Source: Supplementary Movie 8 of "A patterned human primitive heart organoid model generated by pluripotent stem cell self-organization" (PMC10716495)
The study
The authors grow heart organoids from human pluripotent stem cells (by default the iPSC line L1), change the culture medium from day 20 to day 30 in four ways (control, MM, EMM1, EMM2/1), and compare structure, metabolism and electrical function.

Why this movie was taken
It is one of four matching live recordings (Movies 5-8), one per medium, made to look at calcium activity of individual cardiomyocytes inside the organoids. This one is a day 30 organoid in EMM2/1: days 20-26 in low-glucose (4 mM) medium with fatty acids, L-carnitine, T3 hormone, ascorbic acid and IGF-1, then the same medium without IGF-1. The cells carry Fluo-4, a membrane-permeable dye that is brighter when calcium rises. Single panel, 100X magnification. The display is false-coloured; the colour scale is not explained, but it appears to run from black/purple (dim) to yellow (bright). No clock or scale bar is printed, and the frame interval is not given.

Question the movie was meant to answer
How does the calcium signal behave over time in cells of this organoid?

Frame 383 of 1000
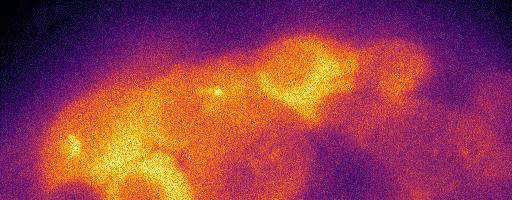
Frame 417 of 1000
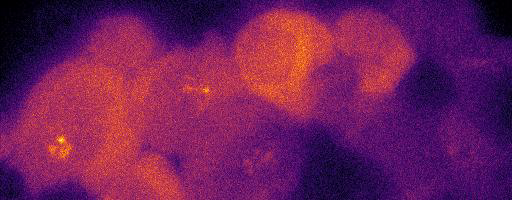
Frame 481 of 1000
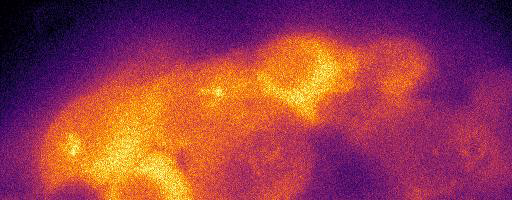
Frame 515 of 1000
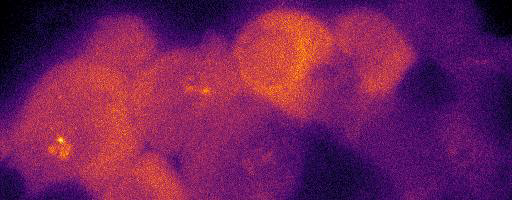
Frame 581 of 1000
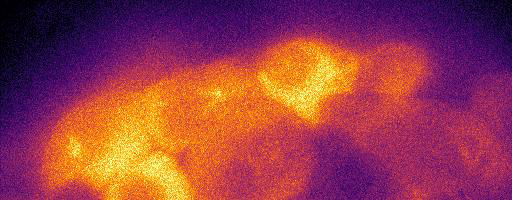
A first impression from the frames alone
The rise in resting Fluo-4 seems to be mostly in cytoplasm and to spare the round, nucleus-like interiors. In early rests the round interiors differ little from their surroundings. By frames 656-970 both cells show a clearly dimmer round interior framed by brighter cytoplasm, at late and broadly similar phases of the cycle. Small dyes and calcium generally pass nuclear pores, so a rise in free cytosolic calcium should largely reach the nucleus during such long rests. A gain confined to cytoplasm would fit Fluo-4 or calcium building up in mitochondria or endo/sarcoplasmic reticulum at least as well as rising cytosolic calcium. This is inference: out-of-focus light, loss of nuclear dye or slow nuclear drift could also do it. A mitochondrial contribution would be relevant in a medium meant to promote oxidative metabolism.

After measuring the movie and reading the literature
Nucleus-like interiors share the resting dye rise
In one beating heart organoid, resting calcium-dye brightness rose over ten seconds in the round interiors of all four measured cells as well as in their cytoplasm, and part of the growing contrast comes from interiors that empty slowly after each beat while beats became more widely spaced.

The tests that would name a cause - a nuclear stain, a mitochondrial calcium sensor, a ratiometric dye, permeabilisation - cannot be run on this movie. What follows concerns four cells in one EMM2/1 recording.

Heart muscle cells here flash with calcium about once a second. Between flashes the dye does not return to its earlier darkness: mean rest brightness climbs from 51.6 to 66.2 within 10 s. The first reader thought this rise was mostly cytoplasmic and spared the round interiors.

Sparing is contradicted in 4 of 4 cells. Interiors brightened 18-25% from first to last rest, cytoplasm 20-32%. The interior lagged its cytoplasm in three cells and led it in the right-hand cell. The contrast growth itself is real in both named cells: the interior/cytoplasm ratio falls from 0.902 (rest 1) to 0.855 in the large round cell and 0.867 to 0.822 in the left cell.

Part of this is timing. Interiors empty more slowly after a beat, clearly so in two of four cells, as published for cardiomyocyte nuclei (PMC6373492). Early beats were 0.76 and 0.80 s apart, late ones 1.02-1.06 s, so at rests 2 and 3 the interiors still held leftover signal. Comparing the same rests before and after extrapolating each tail to its end level, the fall shrinks from 0.063 to 0.022-0.029 in the round cell and from 0.034 to 0.004-0.014 in the bottom cell, reverses in the right cell, but only shrinks from 0.045 to 0.029-0.039 in the left cell.

Three cytoplasm patches in the round cell differ among themselves (11-18%) as much as from the interior (10.5-12%), so its residue is not specific. In the left cell every cytoplasm patch (18-23%) exceeds both interior halves (13-17%); that residue stands. It counts against a pure timing account. So does the fall from rest 1, which no short interval precedes.

The left residue could be organelle dye, glare from bleaching puncta (-32%), out-of-focus light or a small focal change; the nuclear edge does widen slightly. The gain shows no convincing mitochondrial texture. None of these causes is tested, nor is the cause of the whole-cell rise.

Three other media show little or no rise, and interiors could not be measured there. The paper plots whole-cell traces, amplitude and frequency.

Verdict: contrast growth confirmed in both named cells, sparing refuted in four of four, organelle reading untested and not supported.

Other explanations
Organelle calcium or trapped dye (mitochondria/SR). Tests it needs - nuclear stain, mitochondrial sensor, saponin permeabilisation - cannot be run on this movie. For: left-cell residual; slow drift has dN/dC 0.5-0.8 where late tails have 1.2-1.9 and short-interval excess about 1.0-1.9. Against: those tail slopes are inflated by lag; the right cell has the opposite end-level trend; gain texture repeats weakly (r 0.19-0.39; 0.74 only in big-cell cytoplasm, which holds a local bright spot). About 15% as a contributor.
Rising free calcium: nuclei rise too (4 of 4). Against: late rests are displaced opposite to contraction (left edge +1.1 px at rests 2-3, -0.76 at rest 11), confounded by about -0.5 px drift of nearby puncta. About 40% as cause of the whole-cell rise.
Out-of-focus cytoplasm over the interior: would hide a larger true difference; cannot be excluded in widefield and works against my reading.
Focus: outer-edge sigma 3.9-4.6 px is stable, but the nuclear lower-edge sigma grows 2.4 to 3.4 px and the largest punctum fit shrinks 5.8 to 3.9 px as it bleaches, so a small focal change is not ruled out. It is unlikely to raise the field mean by 28%. About 10% for contrast.
Bleaching: puncta lose 32% (122 to 83). The left interior half nearer the puncta gains least (13-14% vs 16-17%), so bleaching glare may lower the left interior's gain; untested.
Light effect on cells: not tested.

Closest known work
Nearest, PMC6373492 (opened): rat ventricular myocytes, Fluo-4/AM confocal. Same: nuclear transients lag and decay more slowly, and this raises diastolic nuclear signal; diastolic nuclear signal follows cytoplasmic with slope about 1.1-1.3. Differs: adult rat, paced, confocal, no slow 10 s rise.
PMC4405540 (opened): neonatal mouse myocytes; nuclear transients slower with Fluo-4; warns of fluorescence overlap between compartments.
PMC10046765 (opened): review; dye affinity differs between nucleus and cytosol and dyes may be sequestered in organelles.
PMC8818789 (opened): cardiomyocyte mitochondrial calcium with dihydro-Rhod-2; conflicting reports on diastolic mitochondrial accumulation; uses a validated compartment dye, absent here.
PMC9448542 (listing only): cytosolic and nuclear calcium in hiPSC-cardiomyocytes.
Left as new: only the unexplained 10 s whole-cell rise in one movie and the small cytoplasmic excess in one cell.

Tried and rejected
My first version compared raw rest 2-11 with end levels for rests 3-11 and so overstated the lag correction; the matched test replaces it and lowers the probability from 80% to 60%. Raw N/C as proof of sparing: confounded by spacing. Fixed-delay N/C: falls in big, left and bottom, flat in right, but shrinking tails still affect it. dN/dC tail versus drift: favours organelle reading but biased by lag. Contraction position as a calcium readout: confounded by drift. Gain texture: weak. Slow-decay maps to find nuclei in other movies: dominated by motion rims. Within-beat linear slope: -0.041±0.016 per frame, indecisive.

